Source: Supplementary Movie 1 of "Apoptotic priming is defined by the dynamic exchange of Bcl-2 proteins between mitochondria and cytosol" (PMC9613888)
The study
The authors use photobleaching and photoactivation in cultured cells to measure how anti-apoptotic Bcl-2 proteins behave at mitochondria and in the cytosol, and how this relates to apoptosis.

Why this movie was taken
It is part of the basic comparison of three anti-apoptotic proteins, Bcl-XL, Bcl-2 and Bcl-W; this one is Bcl-XL, listed without any added BH3-only protein. The cells are mouse embryonic fibroblasts lacking Bax and Bak, transiently expressing photoactivatable GFP fused to Bcl-XL (green, fluoresces after activation). Red should be H2B-mRFP, a histone marker of transfected cells. A region in the cytosol is activated with a 10 ms pulse of 405 nm laser, then followed by spinning-disc confocal (63x). Single panel, 30 frames. The interval is probably 5 s, as stated for similar experiments; no clock or scale bar is given. Whether frames before activation are included is not stated.

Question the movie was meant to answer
After activation in one region, what happens over time to the green signal inside and outside that region?

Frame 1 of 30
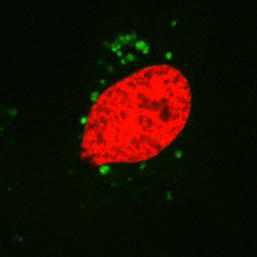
This fibroblast carries a tagged survival protein, Bcl-XL, which normally divides itself between the cytosol and the mitochondrial outer membrane, where its C-terminal tail anchors it. From other work, Bcl-XL restrains Bax and Bak and binds BH3-only proteins; whether it does so partly by shuttling Bax off mitochondria is disputed, since in mammary epithelial cells it instead slowed Bax release (PMC3594749). These cells lack Bax and Bak, so Bcl-XL can be followed without its main effectors and without the outer membrane being permeabilised. The PA-GFP tag stays nearly dark until violet light converts it, so a brief pulse marks only the molecules in one patch. If they are soluble, they should spread through the cytosol within seconds and could then dock on distant mitochondria; if they are firmly anchored, they should stay put. Earlier bleaching work found both behaviours, about half exchanging with a half-time near 20 s and half staying bound (PMC3594749).

The cell appears not to have been activated yet. H2B-mRFP fills one smooth, intact interphase nucleus, with darker nucleoli and no condensation or fragmentation that would suggest apoptosis. The cytoplasm is almost dark, with no bright patch and no mitochondrial network. The only signal is in round granules, clustered beside the nucleus and scattered around it. These are probably autofluorescent lysosomes or endosomes, or perhaps vesicles holding some already fluorescent protein, so they should not be counted as activated Bcl-XL on mitochondria.

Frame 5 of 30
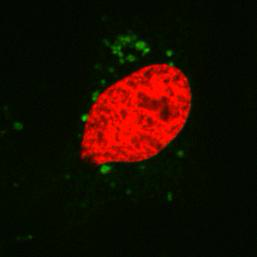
Bcl-XL has not yet been activated. Over these five frames the cytosol stays dark, with no bright patch and no labelled mitochondria, so this stretch serves as a baseline. The nucleus keeps its shape and chromatin texture, as expected of a healthy interphase cell.

The granules behave like endosomes or lysosomes, which supports the earlier reading. One that started well out in the cytoplasm, beyond the perinuclear cluster, appears to move in to the nuclear edge by frame 4 and stop there, slowly at first and then in longer steps. Another, far out at the opposite side of the nucleus, shifts mostly between frames 2 and 3. Such stop-and-go runs are probably motor-driven along microtubules, with dynein a likely candidate for the inward one. The cluster itself stays put, perhaps gathered around the centrosome and Golgi. Taken together, the granules lose about a quarter of their signal in these five frames, most likely through bleaching, so their fading should not be taken for Bcl-XL leaving.

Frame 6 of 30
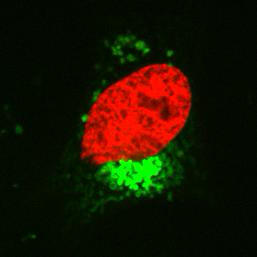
Bcl-XL has now been activated in a patch of cytoplasm pressed against one side of the nucleus, and most of what lights up there appears to be bound to membrane. The labelled protein forms tightly packed lobes and short, thick pieces separated by dark gaps, whereas freely soluble protein would fill the space evenly. These are probably crowded perinuclear mitochondria. A few at the edge look like rings with darker centres, as expected if Bcl-XL sits in the outer membrane.

Fainter rings and a thread-like structure also appear beyond the bright patch, along the flank of the nucleus and out into the cytoplasm. A soluble or loosely bound fraction may already have spread and docked there within one frame interval, but stray activating light could label the same membranes directly. Later frames can help separate these, though the saturated centre would hide small losses. The granule cluster across the nucleus is essentially unchanged, and the nucleus remains intact.

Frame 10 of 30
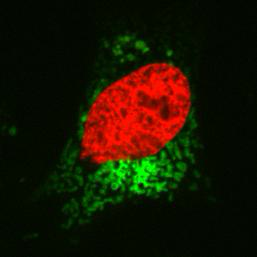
Bcl-XL is leaving the mitochondria where it was activated and accumulating on others, so its membrane binding is reversible. The packed perinuclear mitochondria dim steadily from frame 6 to frame 10, until separate rings and rods emerge from the saturated mass. Meanwhile mitochondria beside the patch brighten, along with those further out in the cytoplasm and up both flanks of the nucleus, where rods and rings become distinct.

A single stray flash cannot explain continued brightening, so spread from the patch now accounts for most of this signal, and bleaching could explain only part of the loss. Mitochondria barely move, and a ring at the patch edge holds its place, so organelle transport is not carrying the label. The spaces between mitochondria stay much darker than the organelles, but a thin process in which no mitochondria can be resolved gains a faint, smooth glow over these same frames. That is probably dilute, soluble Bcl-XL on its way between mitochondria, though out-of-focus membrane could add to it. From other work, Bcl-XL does exchange between mitochondria and cytosol (PMC3594749). Diffusion along connected outer membranes may contribute, but probably could not reach so many separate-looking mitochondria in roughly 20 seconds.

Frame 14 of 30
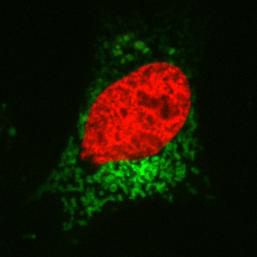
Bcl-XL keeps redistributing from the activated mitochondria to the rest of the population, and the contrast between the two is shrinking. The packed mitochondria against the nucleus lose their solid bright lobes, mostly between frames 10 and 12, and now show as many small rings and short rods, still over twice as bright as those just outside the patch. Mitochondria in the cytoplasmic extension gain label, with a thread-like one toward its tip becoming clearer. A faint mottled signal also emerges across the nucleus, around the granule cluster, so some labelled protein has probably reached the far side of the cell.

Mitochondria just beside the patch change less, perhaps because they now release Bcl-XL about as fast as they capture it. Slower net transfer would be expected as the gradient shrinks, even if each molecule still exchanges at the same rate. The ring at the patch edge remains in place while its surroundings fade, again favouring protein exchange over organelle movement. Bleaching may add to the dimming, but cannot explain the distant gains.

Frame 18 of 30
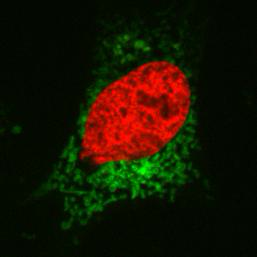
Bcl-XL keeps moving outward, and the far side of the cell is now the clearest gainer. Around the granule cluster across the nucleus, the faint mottling strengthens by about a third into small rods and specks. These are probably mitochondria loaded with Bcl-XL that travelled from the patch, which strengthens the case for long-range exchange. The activated mitochondria dim only by about a tenth over the same frames and remain well over twice as bright as their neighbours, so the distribution is still far from even. The extension, nearer the source, has almost stopped gaining. Near mitochondria filling before far ones is what repeated release and recapture would produce, since freely soluble protein should cross the cell in seconds.

One compact knot beside the nucleus stays brightest. Overlapping mitochondria could explain this, since they would pack more membrane into the optical section; a slower-exchanging pool of Bcl-XL is also possible.

Mitochondria in the cytoplasmic extension now shift a little, and thin threads there become clearer from frame 16 onward. That may reflect organelle movement or focus as well as label gain, but such small local shifts could not spread Bcl-XL cell-wide. The nucleus remains intact.

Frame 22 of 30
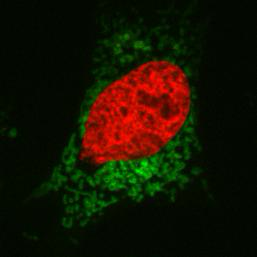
Bcl-XL is still passing from the activated region to the far side of the cell, though more slowly, and sharing remains uneven. Between frames 18 and 22 the patch loses about a sixth of its signal while mitochondria around the granule cluster across the nucleus gain about as large a fraction of theirs. Bleaching may contribute to the loss but works against the gain. The extension holds nearly steady, as expected if arrival and departure, plus bleaching, roughly balance there.

The brightest perinuclear knot, compact through about frame 20, opens into separate rings and short pieces by frames 21 and 22, and it fades in step with the rest of the patch. This favours overlapping mitochondria over a single immobile deposit of Bcl-XL.

Many mitochondria now show bright rims around dark centres, including a blob at the tip of the cytoplasmic extension that opens into a ring. That fits Bcl-XL in the outer membrane of short, rounded mitochondria. Loss of Bax and Bak has been linked to reduced mitochondrial fusion, but other work on such fibroblasts saw no change in mitochondrial shape (PMC2681411), so the cause is open. Individual mitochondria shift and bend between frames, so movement or a slight focus change may sharpen the rims. The nucleus shows no apoptotic change.

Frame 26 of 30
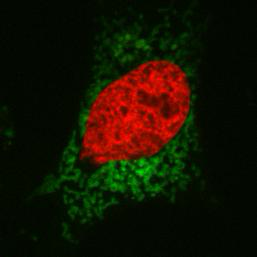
Net transfer of Bcl-XL is slow but has not clearly stopped. Mitochondria across the nucleus still gain slightly while the perinuclear ones lose about a tenth of their signal and those in the extension dim a little. Bleaching alone should dim all of them, so the far side's share is probably still growing, although a slight focus change could contribute. The perinuclear mitochondria stay several times brighter than the far ones. Even a true plateau would not mean that Bcl-XL had stopped exchanging: once the label is spread, continued release and rebinding becomes invisible.

The bright knot closes up again at frame 23, loosens, and keeps changing outline through frame 26, while its signal goes on falling along with its surroundings. Shifting, overlapping mitochondria explain this best. At the extension's tip, the ring-shaped mitochondrion persists to about frame 24, then gives way to an elongated form reaching outward, toward a faint spot that already lay beyond it. This could be movement or reshaping, or a longer organelle coming into focus.

In the thin process beside the extension, the smooth signal withdraws: the outer part fades to near baseline while the part nearer the cell body brightens. The process may be retracting, or tilting out of focus. The nucleus remains intact.

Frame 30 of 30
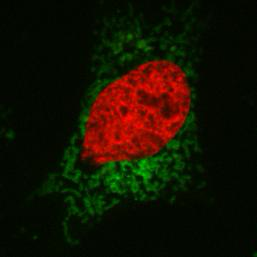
Bcl-XL ends the movie spread across the cell's mitochondria but not evenly, and a slow net transfer probably continues. Over these last frames the patch and the extension each dim by about a tenth, while mitochondria across the nucleus hold their signal, so their share of the label still creeps up. Every region dips together at frame 27, which looks like a change in illumination or focus and not a loss of protein. At the end, far mitochondria are still only about a fifth as bright as the brightest ones at the activation site. The perinuclear knot persists, changing outline and fading only slightly, at the same pace as the rest of the patch, so it shows no sign of holding Bcl-XL more tightly. Denser, overlapping membrane is the simpler explanation.

The mitochondria themselves keep changing. The elongated one at the extension's tip becomes a longer, hooked thread by frames 28 to 30, its foot lying where the faint spot beyond the tip had been, so two parts of one organelle may have come into the same plane, or two may have joined. The thin thread crossing the base of the extension, straight before, bows into an arch. The smooth signal in the process dips with everything else at frame 27 and recovers near the cell body by frame 30; its outer part stays dark.

Because these cells lack Bax and Bak, the redistribution after activation shows that Bcl-XL can leave mitochondria and reach others without either protein. The nucleus remains intact, so this exchange accompanies no visible apoptosis.

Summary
Bcl-XL behaves here as a reversibly membrane-bound protein that moves between mitochondria in a cell lacking Bax and Bak. Assuming 5 s per frame, frames 1–5 (0–20 s) form a dark baseline, with only granules fluorescing. By frame 6 (25 s) the pulse has lit tightly packed membranes beside the nucleus, probably mitochondria. Over the next 20 s these dim while mitochondria nearby and in the cytoplasmic extension brighten. The extension is about half filled 10–15 s after activation and levels off by about frame 18. Mitochondria across the nucleus fill later, reaching half of their final signal only about 45 s after activation, and their share of the label is still creeping up at frame 30 (145 s). Sharing stays uneven: far mitochondria end about a fifth as bright as the brightest in the activated region.

The spaces between mitochondria stay much darker than the organelles, but a smooth, faint signal fills a thin process as the patch dims, probably dilute soluble Bcl-XL. Free protein alone should cross the cell in seconds, so repeated release and recapture probably sets the slower pace. Diffusion along connected membranes may add to the spread. Mitochondria shift and change shape, but too locally to carry the label cell-wide. The nucleus shows no apoptotic change.

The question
Inside the region, the Bcl-XL signal falls to about 40% of its first activated value, fastest in the first 20–40 s (frames 6–14), then slowly. Outside, signal rises first nearby, then on mitochondria across the nucleus. The movie answers this clearly in kind: Bcl-XL leaves activated mitochondria and reaches others. Bleaching cannot be the main cause, because distant mitochondria gain signal. In the study's companion movie with tBid, a similar patch stays in place for 20 frames, its unsaturated parts barely dimming and its surroundings gaining nothing. Earlier bleaching work put the mobile half of Bcl-XL at a half-time near 20 s (PMC3594749). The movie answers only partly in amount: saturation at frame 6 hides early loss, bleaching is uncorrected, and the interval is assumed. It cannot by itself separate cytosolic transfer from membrane continuity, or say how much would finally remain bound. Frames 5, 6, 10, 14, 22 and 30 show it best.

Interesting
First, granules fluoresce before activation and some move in stop-and-go runs. A few lie beyond the outline of the labelled cell, and the companion movies also show such granules outside the labelled cell. This favours autofluorescent lysosomes over fusion protein. I am fairly confident they are not activated mitochondria, and moderately confident they are autofluorescent; a lysosomal dye and untransfected cells would test this.

Second, the knot beside the nucleus stays brightest to the end, yet from about frame 14 it fades nearly in step with the rest of the patch. Overlapping mitochondria are therefore likelier than a slowly exchanging Bcl-XL pool, though early saturation limits the comparison. My confidence is moderate. Normalising to a matrix marker in z-stacks, and repeating with a binding-groove mutant, would settle it.

Third, many mitochondria look like small rings, and one at the extension's tip seems to become a long, hooked thread between frames 24 and 30, reaching a faint spot that was already there. This could be reshaping, joining, or one organelle coming into focus. Loss of Bax and Bak is an uncertain cause of the ring shapes, since reports on fibroblast shape differ (PMC2681411) and the companion cell with Noxa has long tubules. Matrix-labelled volume imaging across expression levels, with Bax or Bak restored, would test it.

